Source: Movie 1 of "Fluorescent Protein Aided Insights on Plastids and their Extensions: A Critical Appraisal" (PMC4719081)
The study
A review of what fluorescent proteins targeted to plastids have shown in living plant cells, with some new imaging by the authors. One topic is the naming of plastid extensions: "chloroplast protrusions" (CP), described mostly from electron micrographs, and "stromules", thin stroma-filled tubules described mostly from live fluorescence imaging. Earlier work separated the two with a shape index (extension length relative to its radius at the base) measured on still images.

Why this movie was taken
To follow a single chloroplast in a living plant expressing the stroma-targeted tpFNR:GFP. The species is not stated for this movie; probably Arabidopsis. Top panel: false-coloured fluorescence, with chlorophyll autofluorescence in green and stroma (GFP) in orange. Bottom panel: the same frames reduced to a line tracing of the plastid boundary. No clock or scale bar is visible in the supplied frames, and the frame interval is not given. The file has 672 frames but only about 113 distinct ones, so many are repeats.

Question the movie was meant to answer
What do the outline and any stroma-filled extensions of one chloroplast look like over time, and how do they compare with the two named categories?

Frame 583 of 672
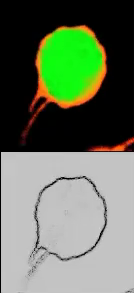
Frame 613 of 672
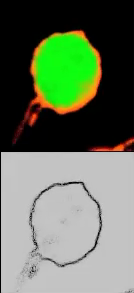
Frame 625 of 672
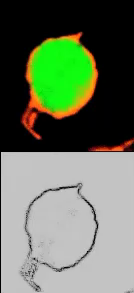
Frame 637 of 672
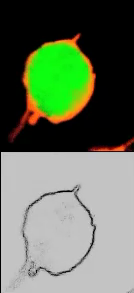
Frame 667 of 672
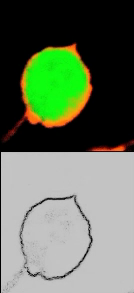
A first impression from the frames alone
The chloroplast moves with stromules in front and a tether-like spike behind. Seen: after two stromules extend, the body makes its largest displacement of the movie, roughly a third of its width, broadly toward their tips. A spike forms at the trailing pole and keeps its tip nearly in place as the body leaves, then travels with it and shortens. The partly visible neighbour does not show the same sideways shift, and the nearly stationary spike tip argues against pure stage drift. The third stromule (313-355) was also accompanied by movement toward its tip, whereas the longer, bent second stromule was not (191-235). Established: stromule-directed chloroplast movement has been reported in leaves. Inference: thin, straight tubules may pull or be guided with the body, while a trailing attachment resists until it slips. The paired leading and trailing arrangement is not explained by the background.

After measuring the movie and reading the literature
Chloroplast moves toward its tubules, trailing a spike
In one event, a chloroplast slides about a third of its width toward the thin tubules it has put out while a small spike at its rear lags and stretches, but nothing in the movie tests whether the tubules pull or the spike holds it back.

The decisive tests, cutting the tubule or spike and tracking cytoplasmic flow, cannot be made from this movie, and the general rule that the body follows its stromule fails in 2 of 4 episodes here. What remains is one event in one chloroplast.

That event is real. Over 16 distinct images the body shifts 26.6 px, about a third of its 77 px diameter, on an almost straight path aligned with its extensions; 14 of 15 steps go their way. No equally long window before frame 577 exceeds 12.9 px. A neighbour at the crop edge registers within 2 px to frame 649, which argues against stage drift, though it is small and fading.

At the rear, a pre-existing shoulder is drawn into a spike. While the body moves 17.4 px, the tip moves 8.2 px and its distance from the centre grows by 8.6 px, in one narrow sector close to the trailing direction. The tip lags by half; it does not stay in place. A few degrees of rotation cannot produce this.

The mechanics are weaker. One of the paired tubules is a blob by 613 and the other is hooked during fast steps. Whether it shortens depends on the threshold. The first stromule, thin and largely straight, lay on the trailing side, which the first reader did not mention. Ten pixels of movement just before the spike produced no rear stretch, as did nearly as much at 307-349, so a held rear point is not a constant companion of movement. When the spike shortens, the body slows instead of jumping. Shared cytoplasmic, ER or actin motion remains about as likely as tubule pulling.

The source paper uses the series to argue that protrusions and stromules are one dynamic structure. Figure 2B panel 10 shows tubule, blob and opposite spike without discussing movement. The nearest known work is Kumar and colleagues, who measured stromule-directed movement and described anchoring and opposed stromules. Erickson and colleagues described extensions drawn from anchored tips, and ER contacts have been proposed to pull plastids. What is left is a single example of a leading tubule and a lagging spike on the same moving chloroplast: a new case of a known kind.

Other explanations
1. Body and tubules carried together by cytoplasmic, ER or actin motion, tubules marking rather than making it (0.45). For: tip sweep in x, hooked tubule, first stromule trailing. Against: near-static neighbour, though it may lie in another layer or cell. Untested: no flow reference.
2. Stage or sample drift (0.03). Against: neighbour within 2 px to 649 while the body moves about 23 px; spike tip moves half as far.
3. Focus change (0.1 as sole cause). For: neighbour and tubules dim. Against: a 27 px directed shift with little change in body area.
4. Spike is an active protrusion rather than a held point (0.35). For: a spike near the same pole at 163-169 with little body movement; 10 px of earlier movement gave no rear stretch. Against: growth coincides with the fast phase and its tip lags.
5. Rotation. Estimated -6 to +4 degrees; it cannot produce 8.6 px of radial lengthening.

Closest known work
Nearest: PMC5815851 (Kumar 2018, opened, passages read). Same: chloroplast movement correlates with stromule direction, also without immune induction; actin anchors stromules and bodies; a chloroplast with stromules in opposite directions barely moved while one with a single stromule was rapidly pulled. Differs: N. benthamiana, many plastids, markers and drugs; in passages read, no moving chloroplast with a lagging rear spike.
PMC5498514 (Erickson 2017, opened, passages read): tips anchored near the nucleus, extension drawn out as plastid and nucleus separate. Same principle as the spike; no leading tubules.
PMC10726010 (2023, opened, passages read): stromule pulled outward with ER contact and retracting when contact broke; low displacement attributed to pulls in several directions.
PMC4739594, PMC5995270: search openings only.
Left as new: one example of a leading tubule and a lagging rear spike together on a chloroplast that does move.

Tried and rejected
Withdrawn from my first draft: a second lagging spike at 121-133. The body moved only 2.6 px and the tip about 6 px, mostly sideways, so it was not held.
Narrowed: "leading tubule shortens" depends on threshold.
Rejected: stage drift; rotation as cause of the stretch; body follows its stromule as a rule (2 of 4); speed scaling with extension length (r = 0.06, 0.03 before 577); brake-and-slip (no speed-up); movement in general stretches the rear (r = 0.31, 0.13 before 577).
Uninformative: path-based straightness (gap closing merged tubule and blob, 0.91-0.96 even where the hook is visible), so the hook is a visual call; neighbour registration at 661.

